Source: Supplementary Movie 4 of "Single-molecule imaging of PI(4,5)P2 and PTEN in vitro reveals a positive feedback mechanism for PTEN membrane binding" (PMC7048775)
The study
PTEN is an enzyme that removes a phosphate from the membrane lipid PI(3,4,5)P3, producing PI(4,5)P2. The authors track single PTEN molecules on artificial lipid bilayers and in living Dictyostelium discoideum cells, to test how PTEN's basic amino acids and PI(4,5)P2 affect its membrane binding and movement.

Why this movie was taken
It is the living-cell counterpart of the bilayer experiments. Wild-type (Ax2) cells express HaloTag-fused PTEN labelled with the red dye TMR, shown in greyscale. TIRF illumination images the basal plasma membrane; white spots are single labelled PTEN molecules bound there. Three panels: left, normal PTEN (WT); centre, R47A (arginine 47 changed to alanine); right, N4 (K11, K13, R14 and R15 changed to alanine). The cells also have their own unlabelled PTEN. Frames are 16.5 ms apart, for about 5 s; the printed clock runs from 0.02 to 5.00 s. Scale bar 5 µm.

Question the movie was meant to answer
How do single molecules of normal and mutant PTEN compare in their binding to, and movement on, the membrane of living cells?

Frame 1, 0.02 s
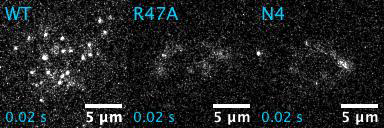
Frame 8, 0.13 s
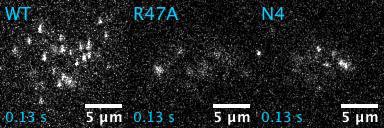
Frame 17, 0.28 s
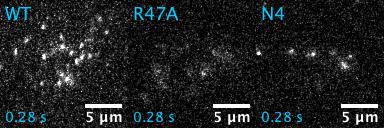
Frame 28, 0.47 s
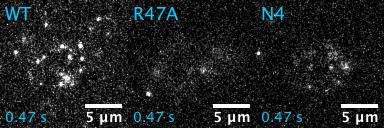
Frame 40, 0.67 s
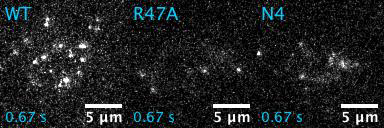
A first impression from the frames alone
One wild-type site stays occupied for the whole movie. Seen: the compact spot at the lower-left side of the early bright cluster and the late below-centre molecule lie in the same small area. The site is filled in essentially every displayed frame, within about 0.3-0.4 µm either way. Brightness passes from multi-molecule to single-spot level. The notes treated these as separate objects. Inference: this may be a docking site or nanodomain that many PTEN molecules visit, such as an adhesion, endocytic pit or vacuole contact, rather than one very long stay. One slow molecule plus passing neighbours remains possible.

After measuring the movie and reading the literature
A slow PTEN spot, no proven docking site
In one cell, a spot of the enzyme PTEN stays near one place for all five seconds; it moves like a slowly drifting molecule, as several other spots in that cell do, and stays this long were already known, but whether one molecule or two in turn filled it cannot be proved.

PTEN binds the inner face of the plasma membrane, stays for a time and leaves. In one wild-type cell the reader saw one place that is never empty and suspected a docking site served by many molecules. The decisive tests, co-imaging of a structure marker and counting of bleaching steps, cannot be done: there is no second label, and the display is clipped.

The persistence is real. A compact spot is detected in all 300 frames. It is not fixed: it wanders about 1 µm and lies within 0.4 µm of its median in 73% of frames, whereas a stationary N4 spot shows no growth of displacement at all. Its spread fits free diffusion at D about 0.045 µm²/s (P=0.41).

Persistent signal does not prove one molecule. Under the same loose linking, other spots also trace back across the movie, and with a tighter rule this chain breaks at frame 100. Local brightness rises near frames 52, 69 and 86 and falls back by about 137. A fit with two spots and a broad patch keeps the original spot in every window, but its amplitude roughly halves near frame 93, while a second source about 0.5 µm below brightens. I favour one molecule throughout at about 50%, and a hand-over to a neighbour at about 35%.

The docking-site reading gets weak, mixed support. For it: the second source persists beside the first; up to five tracks cross a point within 3 pixels, above the footprint's 95th percentile of 4; and eight regions are occupied over half the time against 6.2 ± 0.7 by chance. Against it: two tracks at the centre is ordinary, seven cross a point elsewhere, and moving whole tracks to random places yields a best-occupied point of 0.79 ± 0.06 against 0.757 here. Long, slow stays alone therefore create such a place. Seven other tracks in this cell last 2.2-4.5 s.

Five-second stays would be very rare at the source paper's slow rate of about 2 per second, taken from a curve ending near 0.8 s. The same group's earlier work resolved a slower component, 0.11-0.22 per second, a mean lifetime of 4.6 s on low-PIP3 membrane and a proposed stable binding site of unknown identity. That the same state explains this cell is my inference.

Seen: one lasting, slowly moving spot with close neighbours, in 1 of 1 wild-type cells. Untested: its identity, any site, and any mechanism. What remains beyond the published work is only this single example.

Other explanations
1. Hand-over: one molecule leaves and a neighbour stays (about 35%). For: tracks 1-102 and 91-300 overlap; strict chain breaks at frame 100; A dims and B brightens at frames 89-93. Against: A is fitted at nearly the same place throughout.
2. Docking site or nanodomain with exchange (about 12%). For: B persists and brightens and fades next to A; up to 5 tracks (at least 5 frames each) cross some point within 3 px, above the footprint's 95th percentile of 4; 8 regions exceed 0.5 occupancy against 6.2 ± 0.7 in the null. Against: only 2 tracks visit the disc centre, an ordinary number (81% of the footprint has 2 or fewer); the footprint maximum is 7 elsewhere and the null maxima are 6-8; whole tracks moved at random reach 0.79 ± 0.06 occupancy, as high as seen; the spot spreads like a free diffuser.
3. Dye on glass or hot pixel: under 2%. The stationary N4 spot has flat MSD of 0.0012 µm²; this spot's rises to 0.157 µm² by 40 frames.
4. Cell drift: under 2%; no shared motion.
5. Independent random binding in each frame: excluded; null maximum 0.16-0.18.

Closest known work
Nearest: PMC6203803 (opened, passages and Table 1). Same protein, dye, organism and group: three dissociation components, slowest 0.11-0.22 per s; mean lifetime 4.6 s at low PIP3; slow states of D 0.01-0.03 and 0.05-0.08 µm²/s; a stable binding site of unknown identity is proposed. Differs: population statistics in cells expressing myrPI3K2, not one spot. Left as new: nothing established; only that one spot with close neighbours is visible in this movie.
PMC3542079 (opened): PTEN G129E, three states, stable one D about 0.035-0.04 µm²/s, positions followed to 5 s, photobleaching 0.1 per s.
PMC4161299 (opened): PTEN hops and rebinds 0.45-2 µm away; could prolong a spot.
PMC7048775 (source, opened): two states in vivo, curve to 0.8 s.

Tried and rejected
Corrected on rechecking: loose linking is not proof of one molecule, since several other spots also link across the whole movie and the strict chain breaks at frame 100; 'constant contrast' of the spot was too strong, as the fitted amplitude varies from 134 to 294; the other long tracks last 2.2-4.5 s, not 1.6-4.5 s. A check printed nothing and was redone as a check. Single-Gaussian fits failed or widened during the overlap (263 of 300 accepted), so the multi-spot fit was added; it fixes the spot width and bounds positions, so it cannot prove identity. No repeated frames seen. The N4 3.2 s object is broad (sigma 2.1 px) and was not counted as a single molecule, though its identity is unknown. Searches for PTEN hotspots, clathrin or adhesion patches found no direct match.

